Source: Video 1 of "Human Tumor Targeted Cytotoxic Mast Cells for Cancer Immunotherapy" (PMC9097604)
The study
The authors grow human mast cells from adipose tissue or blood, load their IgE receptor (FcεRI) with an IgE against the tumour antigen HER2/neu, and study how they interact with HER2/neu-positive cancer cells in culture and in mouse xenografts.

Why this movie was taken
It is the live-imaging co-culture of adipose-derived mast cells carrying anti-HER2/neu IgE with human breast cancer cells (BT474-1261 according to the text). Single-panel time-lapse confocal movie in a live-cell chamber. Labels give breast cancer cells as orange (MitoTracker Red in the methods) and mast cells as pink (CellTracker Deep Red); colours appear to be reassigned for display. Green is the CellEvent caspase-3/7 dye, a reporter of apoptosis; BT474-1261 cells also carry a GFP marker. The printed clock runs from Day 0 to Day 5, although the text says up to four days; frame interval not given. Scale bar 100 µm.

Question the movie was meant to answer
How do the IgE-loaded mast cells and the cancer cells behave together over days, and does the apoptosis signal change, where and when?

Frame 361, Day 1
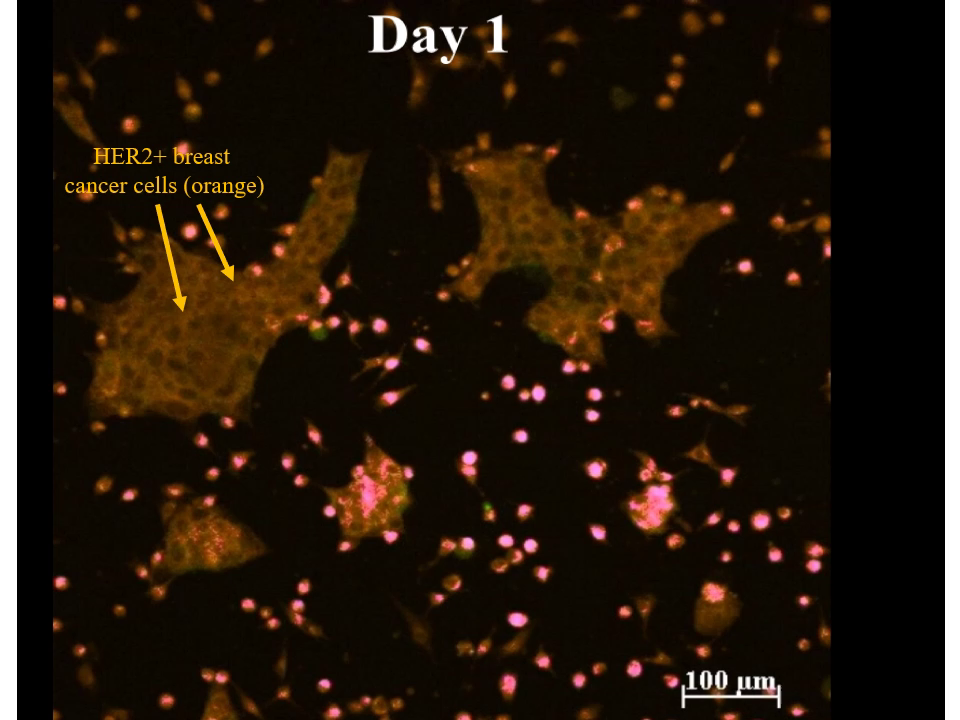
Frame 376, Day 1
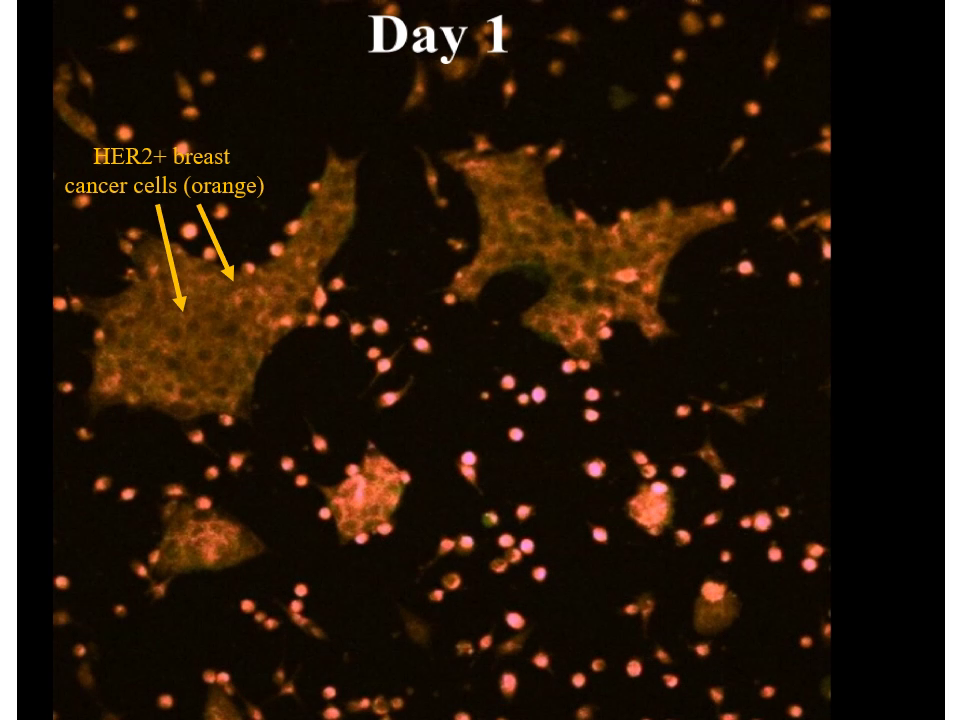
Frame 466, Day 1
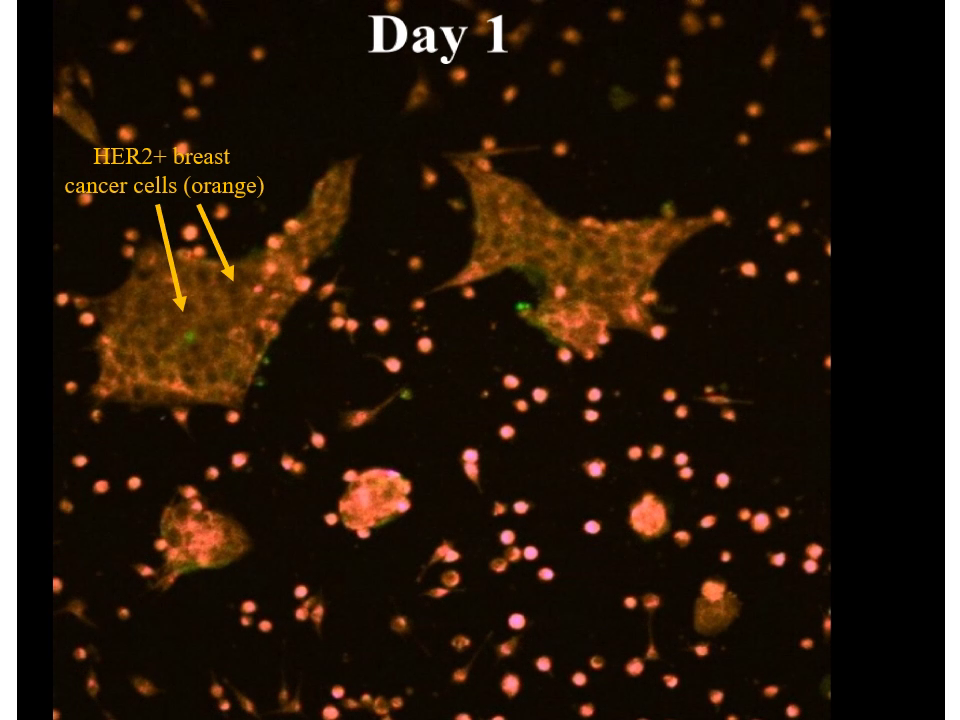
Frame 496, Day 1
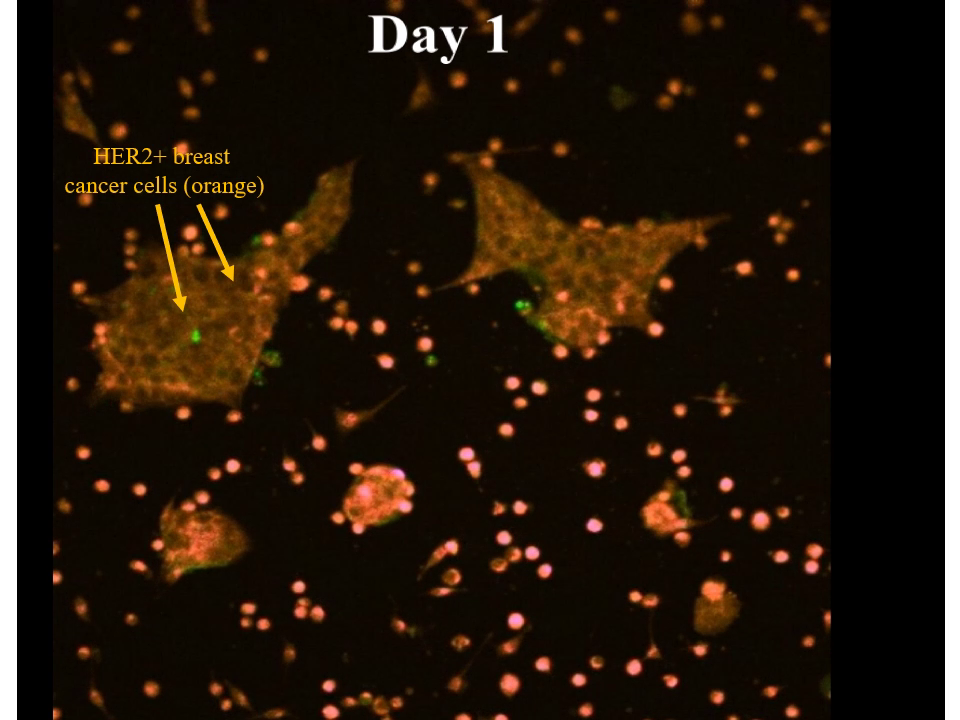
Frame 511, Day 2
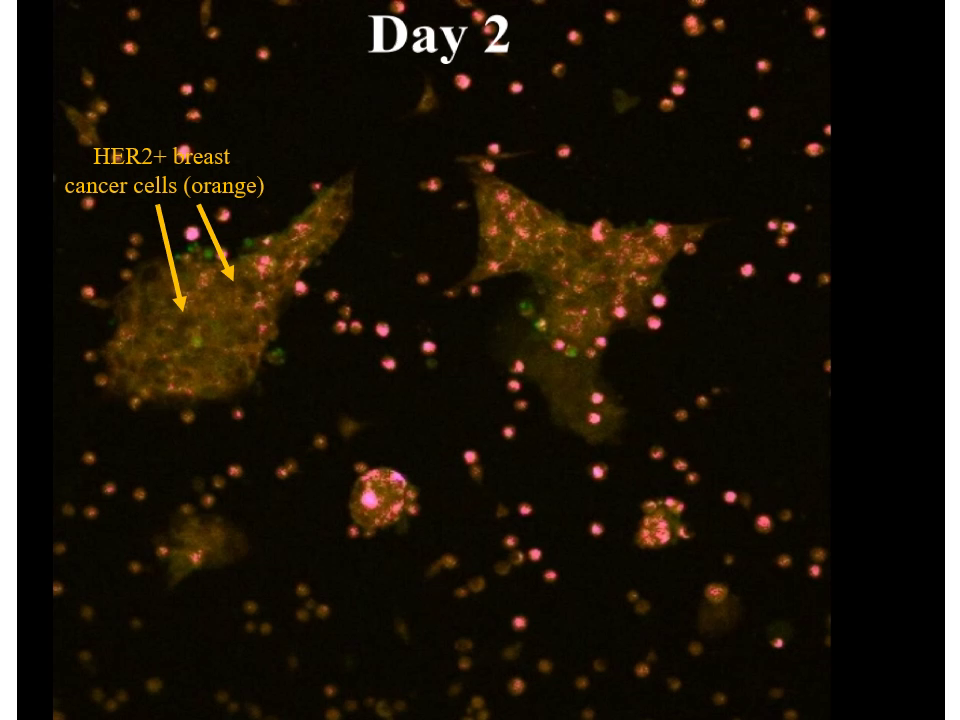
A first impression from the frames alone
Mast-labelled cells balloon into green-positive spheres with the label pressed into a cap, then collapse. Seen: from Day 1, and most often on Days 4-5, separate mast-labelled cells grow a green-positive sphere about as large as the cell, with their own label squeezed to one side. Several then abruptly lose the sphere and leave a small labelled remnant. Established: apoptotic cells without phagocytes can swell and rupture in secondary necrosis. Inference: effector cells are dying too, by activation-induced death, culture exhaustion or light damage. A rarer option is that mast cells hold engulfed or adhering GFP-bearing tumour material. The background treats the green signal as a cancer cell readout, so this affects how total signal is read.

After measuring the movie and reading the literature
Some mast-labelled cells seem to die too
In a film made to show tumour-targeted mast cells killing breast cancer cells, at least nine mast-labelled cells between the tumour islands turn into a green sphere of the death dye with the mast-cell dye shrunk to a cap, which suggests, but without a membrane-integrity test does not prove, that some of the killer cells die as well.

The tests that would settle this are missing: no membrane-integrity dye, z-stack, raw channels, mast-cell-only culture or non-specific-IgE movie. What follows is therefore a description plus a likely reading.

The movie labels green as dead cancer cells. The first reader saw mast-labelled cells in the gaps balloon, turn green and collapse. In part that holds. Of 21 candidate tracks viewed as strips, 9 start in place from a bright pink cell, on Days 4-5; 2 more start from weakly labelled cells, 3 begin at a splice, and 6 do not support the claim. Gap images hold about 100 mast-labelled cells, so this is a minority.

At onset the mast label fell below the control range in 8 of 9 followed tracks, including 4 of 4 isolated ones; the median is 0.43 against 1.00 in 265 neighbour measurements. A second segmentation disagrees for some: two tracks gained label. Green was near zero beforehand in 12 of 14. Swelling of the whole object was measured in 7 of 14 and not in the other 7. Loss of the sphere took two images or fewer in 7 of 17, or 5 of 17 leaving out two that end at display steps. The Day 1-3 examples are insecure.

Best reading, about 0.7: some mast-labelled cells die, death-dye-positive and losing label. That the membrane breaks, that the green is cleaved caspase reporter, and that every pink cell is a mast cell are inferences. Debris landing on healthy cells is the main rival: only 13 of 24 spheres start within 12 px of a labelled peak, though chance predicts 3.5, and tracks 17 and 24 look like it. The cause is untested. Published work finds that IgE-receptor crosslinking promotes human mast cell survival. Lying away from the tumour is no clue, because the islands were masked.

Video 2 cannot test it. In the source paper I opened Figs 3 and 7 and keyword passages: the dye sits in the shared medium, and no exclusion of mast cells from the dye intensity plot is stated. Fig. 2, electron microscopy of a similar culture, was not opened.

The nearest paper, from the same group, reports tumour cell but not mast cell death in fixed cells. Ballooning after caspase-3 activation is known in other cells, and caspase-3 death in mast cells. What is new is a few live sequences in this setting. Practical weight is modest: 3.6-7.4% of green area lies outside the islands, so the claim of tumour cell death is not overturned.

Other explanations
1. Dead tumour cells or debris drifting onto healthy mast cells, 0.12 for the clear cases, higher for 17, 24 and the early examples. For: only 13 of 24 starts lie within 12 px of a mast-labelled peak. Against: chance predicts 14.5%, i.e. 3.5 of 24 (p=6e-6, inflated because tracks were chosen by eye), and label falls at onset in 8 of 9. Test needed: z-stack.
2. The label-bearing cells are single tumour cells that took up Deep Red, 0.1. For: pink cells also carry orange; dyes can transfer over days; 59 and 61 start weakly pink or orange. Against: precursors of the nine clear cases have display blue about 110-230 against 7 in islands, though this took the brightest point within about 16 px, so a neighbour may contribute (for example 54). Test needed: tryptase or KIT stain.
3. Mast cell holding engulfed GFP tumour material, 0.04. Against: near-zero prior green in 12 of 14; no GFP visible on display at Day 0 (island G/R 0.563, orange gap cells 0.561).
4. Refocus or brightness splice, 0.04 for the clear cases. It explains much of the f1111 jump and two of the sudden losses (24, 37), not onsets at f874 and f1156-1297.
Causes not separable: light damage, culture exhaustion, dye load, activation.

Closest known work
Nearest: PMC6387946 (passages read; same group, 2019). Adipose mast cells with anti-HER2 IgE on SK-BR-3; reports tumour cell death "but not ADMC death" over 4 days by caspase-3 and tryptase stain on cytospins. Same effectors and target antigen; differs in tumour line and fixed readout. What is left as new: live sequences of a few mast-labelled cells turning death-dye-positive in such a co-culture.
PMC5216131 (passages read): caspase-3 cleaves DFNA5/GSDME, giving ballooning secondary necrosis; other cells.
PMC6294780 (passages read): balloon-like protrusions as pyroptotic macrophages lose membrane integrity; other cell and trigger.
PMC8630627 (passages read): granule leakage causes granzyme B- and caspase-3-dependent mast cell death; no tumour co-culture in passages read.
PMC3376125 (passages read): FcεRI crosslinking promotes human mast cell survival; against activation-induced death.
PMC9220880 (keyword search gave no match at all; uninformative).

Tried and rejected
Secure Day 1 start: rejected. Rising rate by day: not trusted, because 5 of 16 Day 5 starts fall on the splice and days have unequal image counts. Whole-object swelling as a rule: not upheld, 7 of 14. Abrupt loss as a rule: not upheld, 5 of 17 after removing display steps. Location away from tumour: dropped, since islands were masked out. Large contribution to total green: not supported in the gap, where 3.6-7.4% of green-positive area lies (five images; includes debris); the share within islands cannot be measured. Visible GFP: none. Dye leading the swelling: inconsistent (73, 60, 59 and 40 greener just before; others not), no claim. A check returned no output and was rerun as a check.

